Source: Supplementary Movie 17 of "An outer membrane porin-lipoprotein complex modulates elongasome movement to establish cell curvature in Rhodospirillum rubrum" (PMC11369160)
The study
The authors ask how the photosynthetic bacterium Rhodospirillum rubrum, whose cells are typically curved, gets its shape. They image fluorescently tagged envelope and cell-wall-synthesis proteins in wild-type cells and in mutants, including one lacking PapS, an abundant outer-membrane lipoprotein.

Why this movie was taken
It belongs to time-lapse series following the elongasome, the complex that builds new cell wall as the cell lengthens. RodZ, a membrane protein that is part of this complex, is fused to mNeonGreen. The text cites this movie for the wild-type background (strain SP160); other movies show cells lacking PapS. The signal is cyan, presumably mNeonGreen-RodZ; the white lines appear to be cell outlines. One panel with several cells. The printed clock runs from 0 to 30 min; about 16 distinct frames suggest 2 min steps (inferred). The full legend was not available: the length of the scale bar and the exact imaging mode are unsure.

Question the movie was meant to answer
Where in the cells is the RodZ signal, and how does its distribution change, if at all, over time?

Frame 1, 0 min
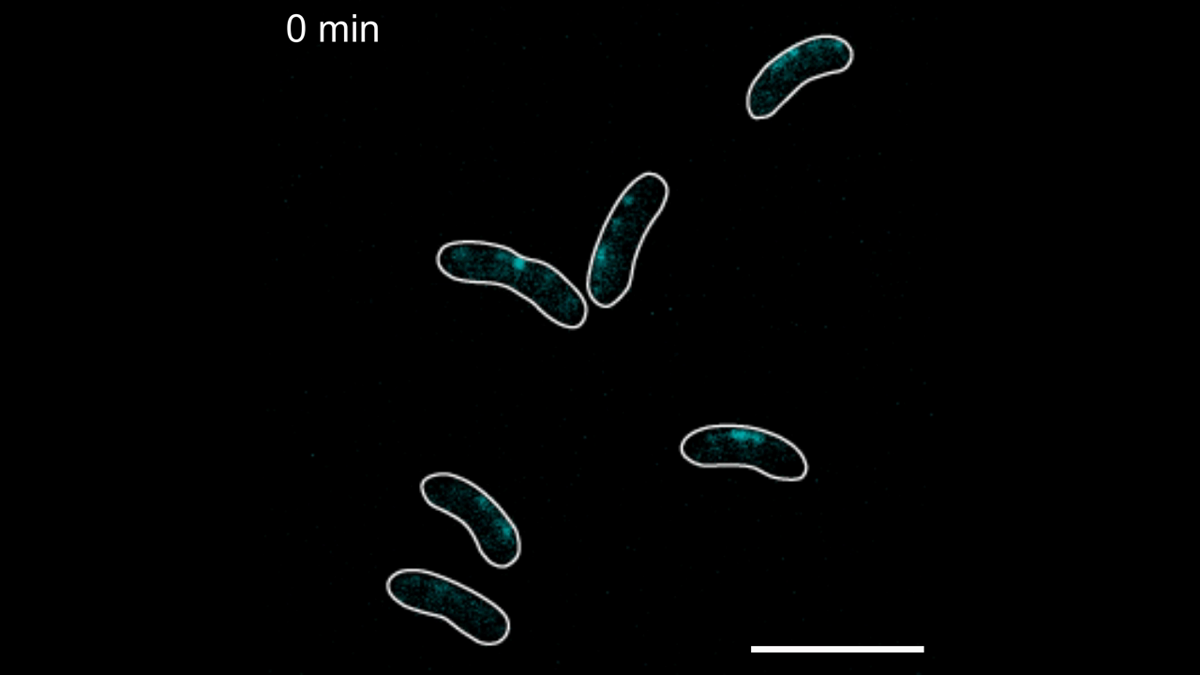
Each Rhodospirillum rubrum cell keeps its curve in its peptidoglycan wall, the mesh between inner and outer membranes that holds turgor. In other rod-shaped bacteria, RodZ spans the inner membrane and links cytoplasmic MreB filaments to the enzymes that polymerise and crosslink new wall, so mNeonGreen-RodZ should report where elongasomes sit, though not how fast they insert material. A curved cell has a longer outer than inner flank, so keeping its bend while lengthening requires more total wall growth on the outer side. The series asks whether the machinery is biased accordingly, and whether that bias depends on the outer-membrane lipoprotein PapS; these wild-type cells are the reference.

At the start, RodZ is already unevenly distributed. In most of the six cells it gathers in patches along the convex flank, with little enrichment on the concave side or at the poles; one cell carries a row of several foci, another a single broad patch near the middle of its outer curve. The lowest cell is dimmer and more diffuse. The longest cell narrows slightly at its middle, with a compact RodZ focus beside the indentation on the outer side, so it is probably preparing to divide. One frame cannot show whether these patches persist or move.

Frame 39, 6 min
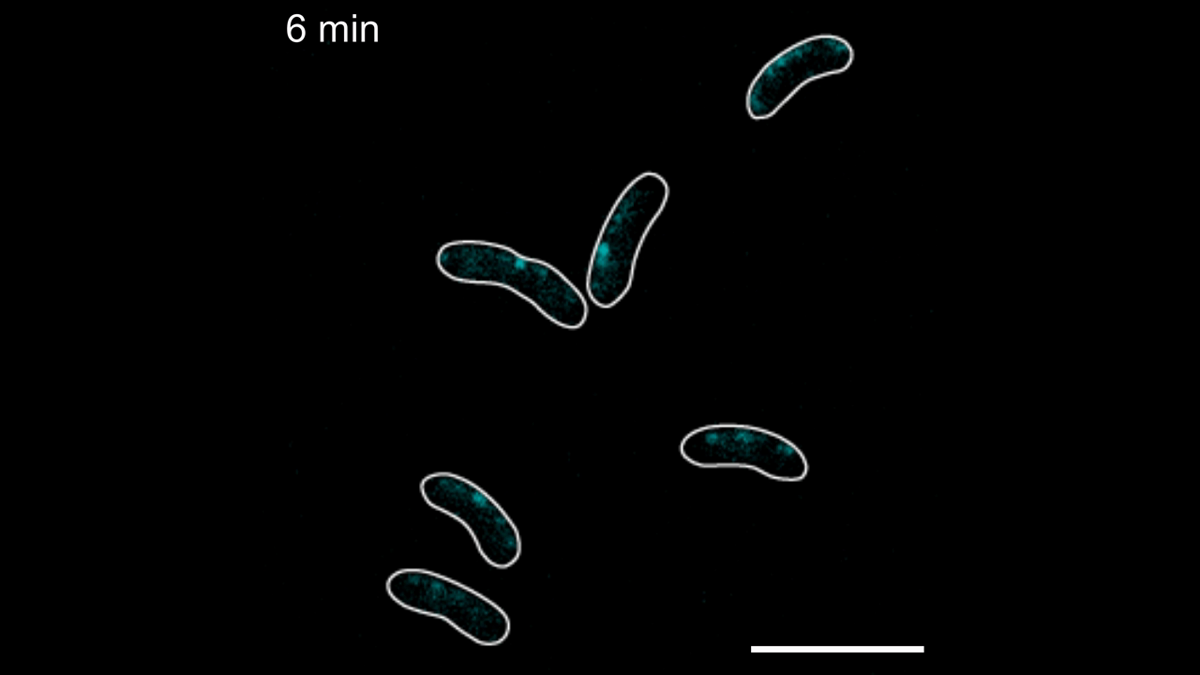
RodZ assemblies are being remodelled within minutes, yet they keep to the convex flank. In the cell that began with one broad patch at mid-arc, the patch has given way to three smaller foci spread along the same outer curve, one of them still at mid-arc. The neighbour with a row of foci now concentrates RodZ in one dominant focus, close to what was already its brightest site. In the small curved cell the brightest focus has changed place along the flank. No cell builds a lasting concave patch.

So the bias probably belongs to the flank, through its curvature or an envelope cue, while individual complexes assemble, disperse or move. Two-minute sampling cannot separate these; in other rods, elongasomes can cross the cell width faster than that. In bent *E. coli*, circling MreB tends instead to accumulate on the inner side, and indentations or bulges have little effect on it (PMC7089770).

The focus at the long cell's indentation persists, consistent with a division site, though local curvature could also hold it. The outlines are unchanged, probably drawn once, so they cannot report growth.

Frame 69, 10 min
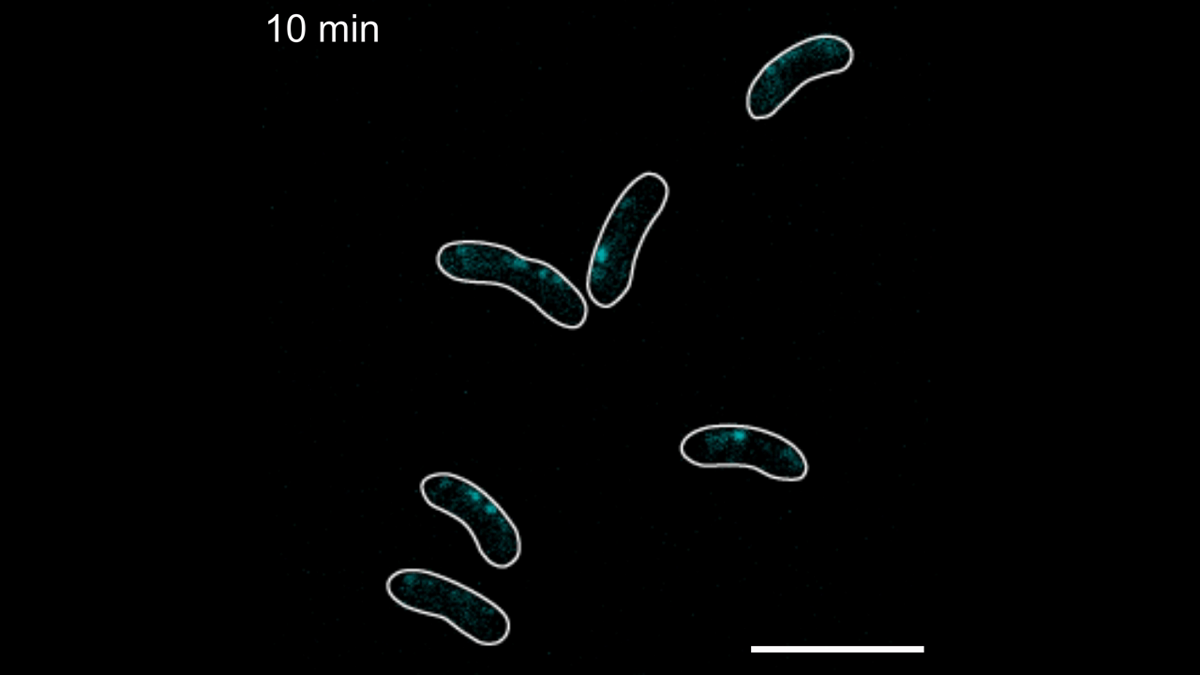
RodZ sites along the convex flank turn over at different rates. In the cell beside the long one, the dominant focus holds its place through all 4 minutes, so that site either retains its complexes or is steadily resupplied. The small curved cell's single focus instead broadens along the flank and resolves into two. In the mid-arc cell the outer two of three foci fade, while the one at mid-flank brightens where it stood. In the uppermost cell, an outer-flank band brightens, then becomes more diffuse. The outward bias survives this reshuffling.

In other rods, elongasomes travel mainly around the circumference, which alone would not shift signal lengthwise. Local assembly and disassembly, or diffusion between capture sites, are therefore likelier, though 2-minute steps cannot show single-complex paths.

In the long cell, the indentation focus stays bright at 8 min, then dims by about a third without leaving its place, as two foci appear farther along the same flank. A site that holds RodZ for 10 minutes still fits early division activity; in *E. coli*, RodZ binds FtsZ and localises to the division site (PMC6946637). The new foci show that this is not the cell's only active site.

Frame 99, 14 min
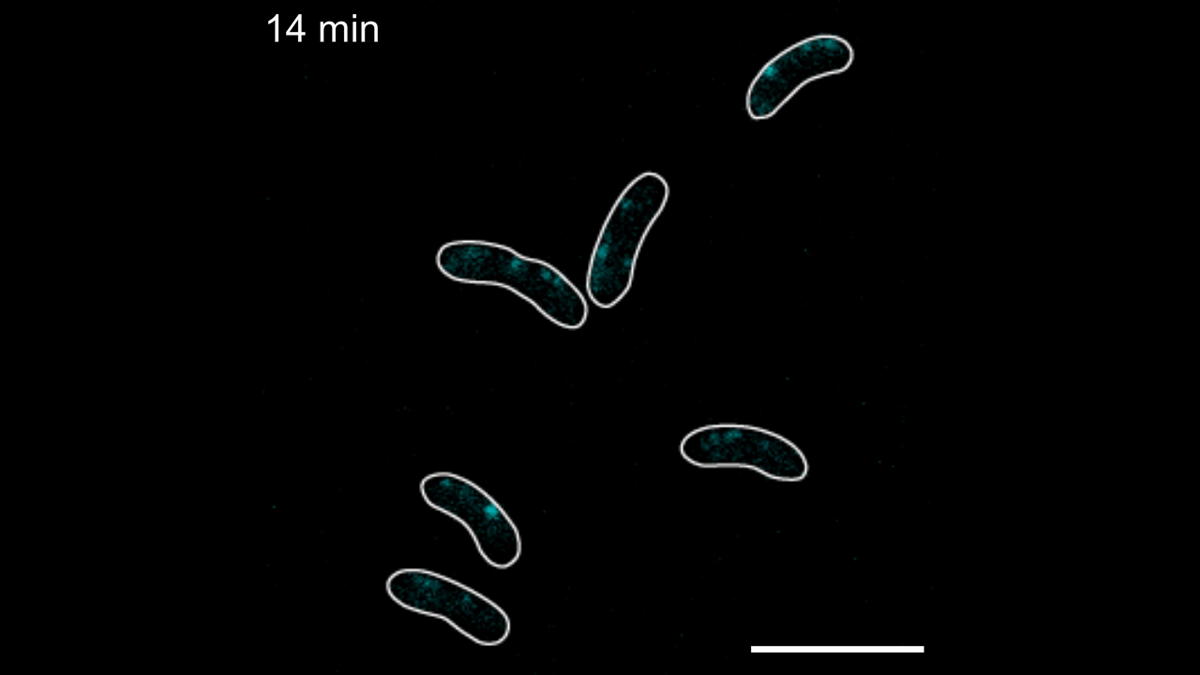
RodZ keeps returning to the same places on the convex flank, which suggests that these sites outlast any one cluster. In the small curved cell, its two foci fade into a weak string along the outer curve within 2 minutes; by 14 min a single bright focus stands about where one of them was. The uppermost cell likewise rebuilds a compact focus where it had only a faint one. A lasting envelope or curvature cue could recapture RodZ there, although clusters circling out of the imaged plane and back could look similar.

Other sites decline: the mid-arc cell's bright focus breaks into dim patches, and the long cell's neighbour keeps its dominant focus in place but about a third dimmer, while a faint one appears on its concave side, across from it. The bias is therefore a preference, not strict exclusion.

In the long cell, the indentation focus brightens at 12 min and is dimmer but still in place at 14 min, so RodZ has been held there at every time point so far. That fits a division site, with local curvature as an alternative.

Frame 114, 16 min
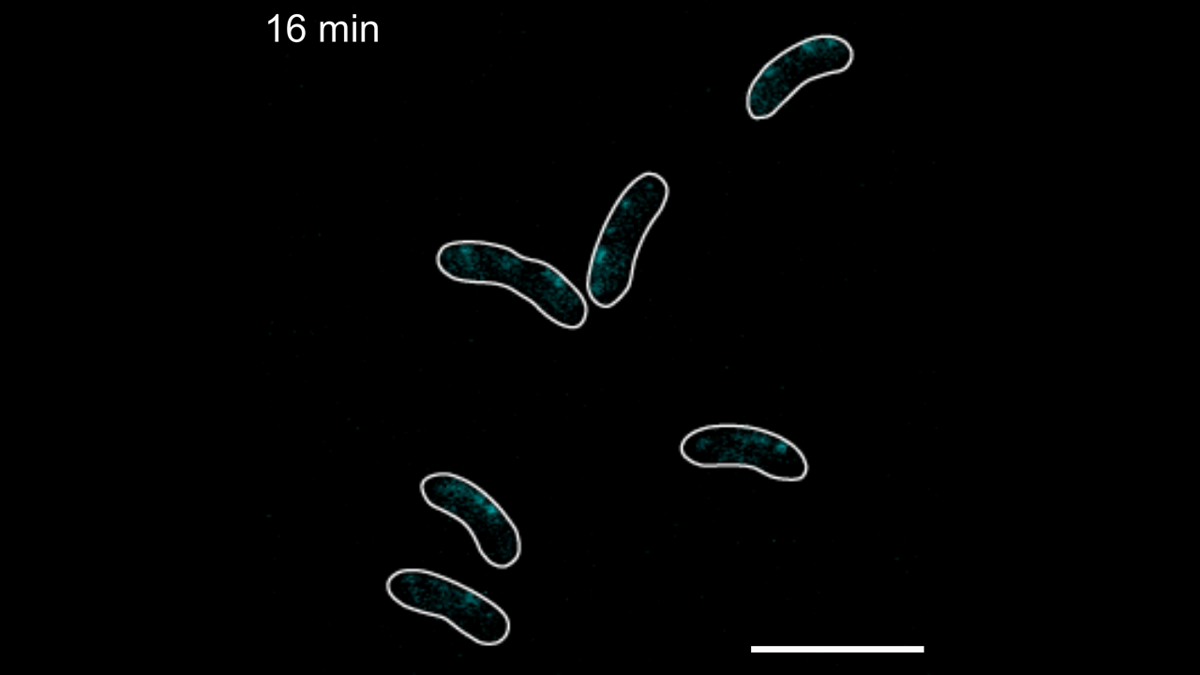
RodZ's outward bias may come partly from how long clusters last. In the long cell's neighbour, the faint concave focus is gone after 2 minutes, while the convex focus opposite it stays in place at much the same brightness and another farther along the flank remains. Convex envelope may therefore hold complexes longer, though one short-lived concave cluster could also have rotated out of the imaged plane.

The convex sites still exchange activity. The mid-arc cell's dim patches fade as a distinct focus appears toward the opposite end of the same flank, more likely local reassembly than one cluster travelling that far. Diffuse RodZ also reaches toward this cell's concave side, so its flank bias is weak at 16 min. The small curved cell keeps its focus at the same site, but it dims as signal extends along the outer curve, so complexes may be redistributing from it.

In the long cell, the indentation focus loosens into a weak, displaced patch while outer-flank foci stand on either side. After being occupied at every time point until now, the site has let its cluster go, so RodZ was not fixed there by a permanent division assembly.

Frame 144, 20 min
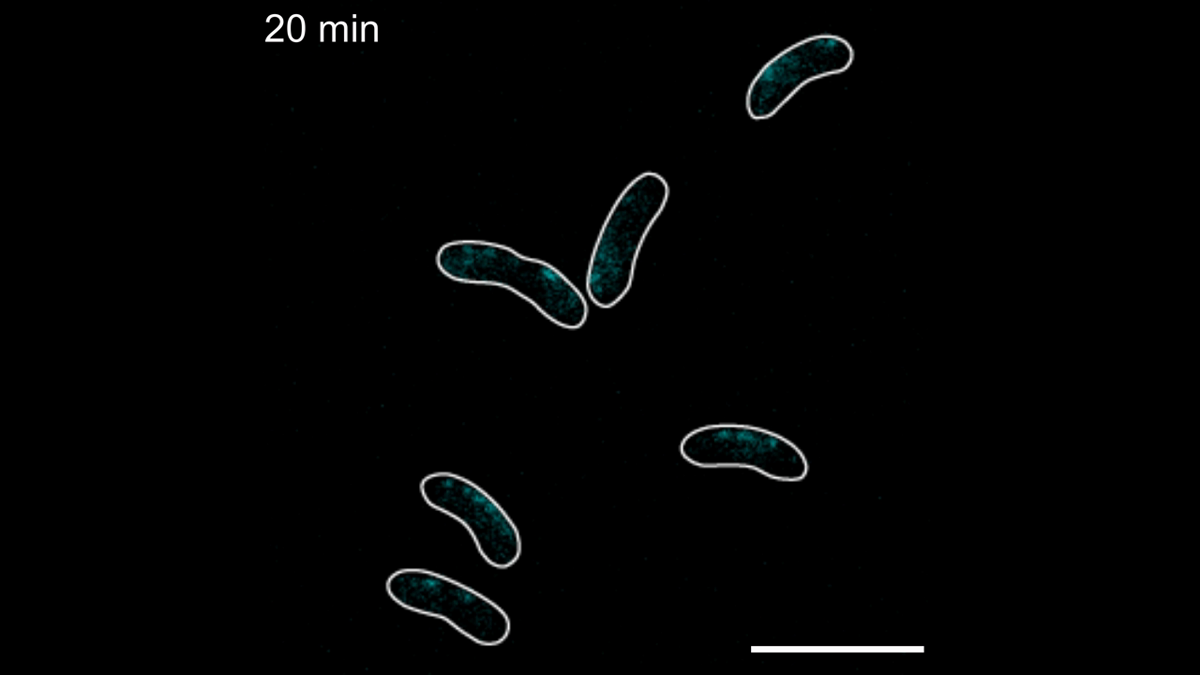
RodZ keeps breaking up and re-forming along the convex flank, so the bias survives even when individual clusters do not. In the mid-arc cell, the focus toward one end disappears within 2 minutes while a bright one stands nearer the other end; by 20 min three foci share the outer curve. The small curved cell resolves its signal into two strong neighbouring foci, about where its pair stood at 10 min, then into a weaker row on the same flank. Probably, complexes from a shared membrane pool are recaptured at different convex positions, although rotation through the imaged plane could also contribute.

The long cell's neighbour loses its compact convex focus to diffuse signal. Some RodZ remains at that level of the flank, so the cluster has dispersed but the site may not have gone. The uppermost cell retains a convex band throughout, brightest at one place, and the lowest, initially diffuse, now has two foci toward its outer side.

In the long cell, RodZ is sparse at the indentation while a compact focus stands on the adjacent outward bulge. The indentation's shape alone therefore does not keep RodZ there, and no lasting division assembly is evident.

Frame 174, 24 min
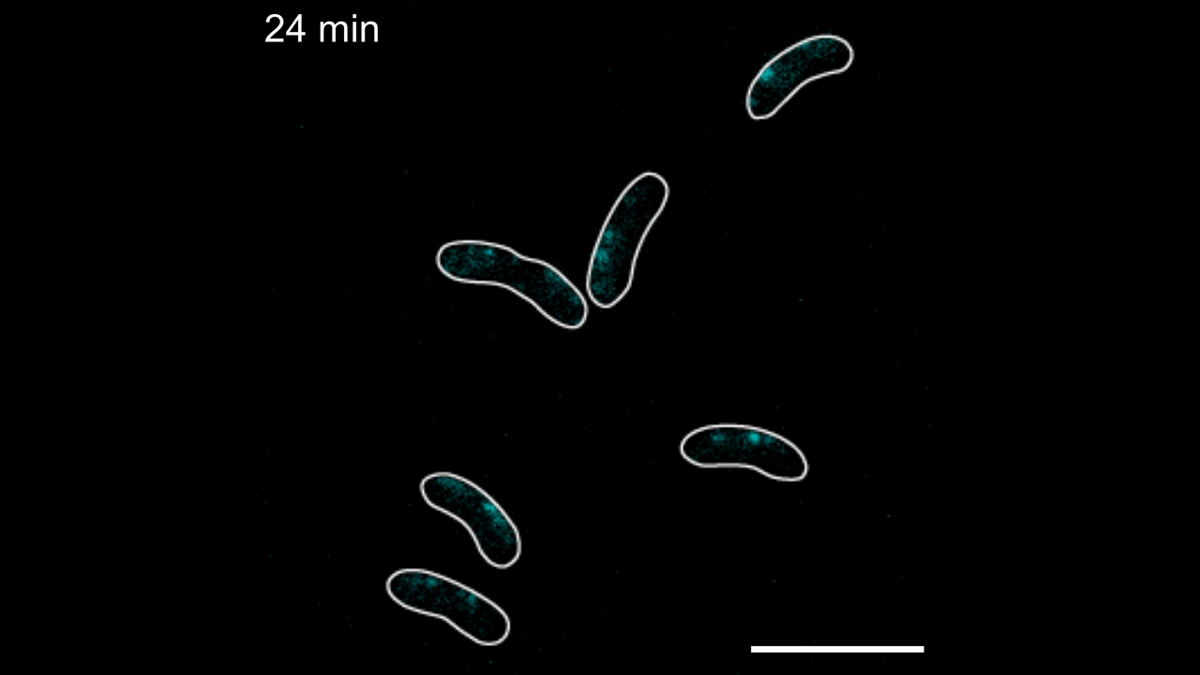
RodZ gathers from loose signal into compact clusters on the convex flank, with each cell on its own schedule. In the uppermost cell, the diffuse band condenses within 2 minutes into one focus, about where the band was brightest, and it holds its place to 24 min. The long cell's neighbour rebuilds a strong convex focus at the very site that had dimmed, then carries two along that flank, as expected if a lasting envelope cue recaptures RodZ. The mid-arc cell instead loses its three foci to faint signal before regaining one bright and one weaker focus. Because some cells brighten as others dim, a shared focus drift is unlikely to explain the turnover. Local recruitment and release of RodZ is more likely, though clusters circling through the imaged plane could contribute.

In the small curved cell, the row gives way to one dominant focus, while the lowest cell keeps two outer-flank sites throughout, so its initially diffuse RodZ was not a fixed difference. The long cell's bulge focus fades as another focus brightens on the far side of the indentation, which itself stays sparse, giving no new support for a division-site assembly.

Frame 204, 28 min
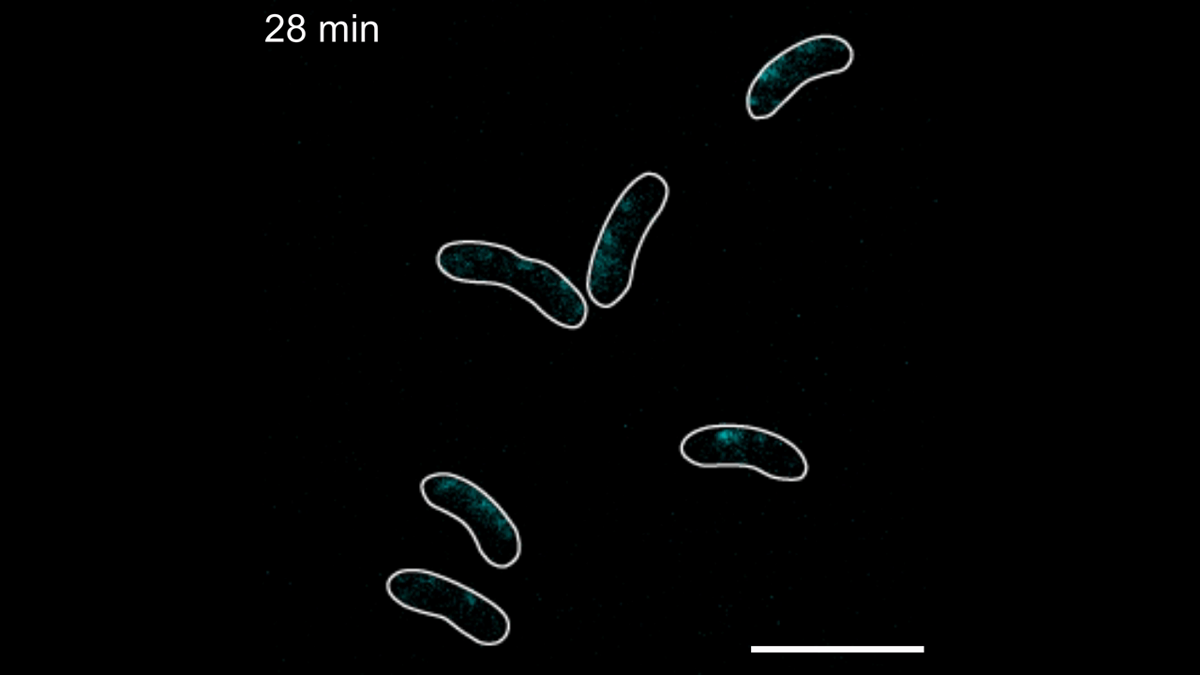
Convex sites differ in how long they hold RodZ: some keep it for many minutes while others empty within two. The uppermost cell keeps its focus in place through 28 min, although it broadens, and the lowest cell retains one of its two outer-flank foci as the other fades. The mid-arc cell instead loses its bright focus to diffuse signal by 26 min, then gathers a new one near where its weaker focus had been, probably by local recapture. In the small curved cell, the dominant focus gives way to several, then to a continuous outer-flank band; the long cell's neighbour also becomes more diffuse. The outward bias thus does not require compact clusters.

In the long cell, RodZ reappears weakly at the indentation after being sparse there since 18 min. The site was occupied through the first 14 minutes, emptied and is now revisited, which fits either a weak preference for that place or intermittent early division activity. The outline is fixed, so it cannot show whether the constriction has deepened.

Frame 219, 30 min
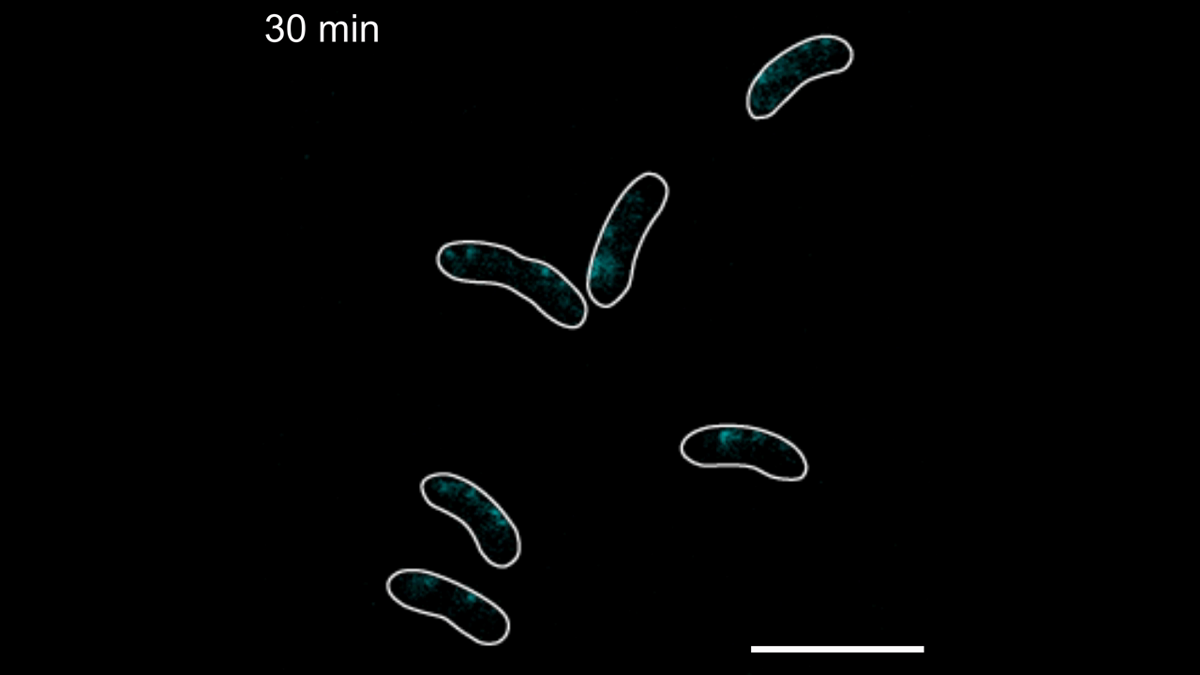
RodZ is still being redistributed along the convex flank at the last time point, so the outward bias outlasts most of the clusters that make it up. In the long cell's neighbour, diffuse signal gathers within 2 minutes into a broad convex patch that reaches partway across the cell, while the small curved cell's band resolves into separate foci along its outer curve. The uppermost cell does the reverse, its long-held focus loosening into a band. The mid-arc and lowest cells keep their main foci in place, so capture and release probably proceed independently at each site.

In the long cell, RodZ leaves the indentation again and a compact focus stands on the adjacent bulge, either moved or newly assembled. A stable division-site assembly is not supported, though the fixed outline cannot show constriction.

Over 30 minutes, RodZ positions change but the flank preference does not, even though each cell's total signal falls by about 13 to 48%, probably mainly through bleaching. This fits outer-biased wall synthesis, though insertion was not measured, and PapS's role needs the mutant.

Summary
Rhodospirillum rubrum holds its curve in its cell wall. RodZ, which in other rods couples MreB filaments to wall-building enzymes, reports where elongasomes probably sit. In these wild-type cells RodZ forms dynamic clusters over a weaker diffuse signal, mostly along the convex flank. At 0 min most cells already show this bias, as a broad patch, a band or a row of foci. From 6 to 20 min clusters split, fade and re-form within minutes. The mid-arc cell goes from one patch to three foci (6 min), one focus (10 min), then a focus toward the opposite end (16 min). The initially diffuse lowest cell gains outer-flank foci. Around 14 min a concave focus appears in one cell, but it is gone by 16 min. By 30 min many clusters have changed and the signal is dimmer, probably mainly from bleaching, but the preference remains. Probably RodZ is repeatedly captured at and released from the convex envelope, although rotation through the imaged plane could contribute.

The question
RodZ lies mainly along the convex flank, as foci, patches or bands, with diffuse signal elsewhere and little lasting concave or polar enrichment. Averaged over the movie, the convex half of each cell carries about 2.3 to 5.4 times the signal of the concave half. The pattern along the flank is partly kept after 2 minutes (mean correlation about 0.5) and mostly lost by about 12, although a few sites last longer; the flank preference persists for 30 minutes. The movie answers this clearly for these six cells: 0 and 10 min show the bias, 16 and 24 min the reshuffling, and 30 min the bias remaining. The lowest cell at 0 min, the brief concave focus and the mid-arc cell at 14 to 16 min show that it is not absolute. How RodZ moves is only partly answered, because 2-minute steps cannot separate assembly from travel. In a companion recording of one curved cell over 19 s (Movie 16, presumably the same fusion), bright patches stay on the convex flank. Wall insertion is not addressed. Straighter cells in Movie 19, probably lacking PapS, show no consistent bias to one side (ratios 0.4 to 1.6), but their outer flank is poorly defined.

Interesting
First, some convex sites last or are reoccupied. One in the long cell's neighbour stays above the rest of its flank at all 16 time points, dim at 18 to 20 min and bright again at 22. In five of six cells the time-averaged pattern is more peaked than if positions were shifted at random, though persistence alone contributes to this. Lasting envelope cues could explain it; confidence moderate. Faster imaging with an envelope marker would test it.

Second, the convex bias contrasts with bent *E. coli*, where circling MreB tends to gather on the inner side and bulges or indentations matter little (PMC7089770); others report MreB enrichment at low or inward curvature, dependent on RodZ (PMC6052060). In R. rubrum another cue may override circling; I am confident of the bias, not the cause. Imaging MreB with RodZ, in curved cells and in cells straightened by loss of PapS, would test it.

Third, the long cell's indentation holds RodZ at every time point to 14 min, then is nearly empty until a weak return at 28. In *E. coli*, RodZ binds FtsZ and localises to the division site (PMC6946637), so this may be early division activity; confidence low, because the outlines are drawn once and show neither constriction nor growth. FtsZ labelling with outlines redrawn each frame would test it.

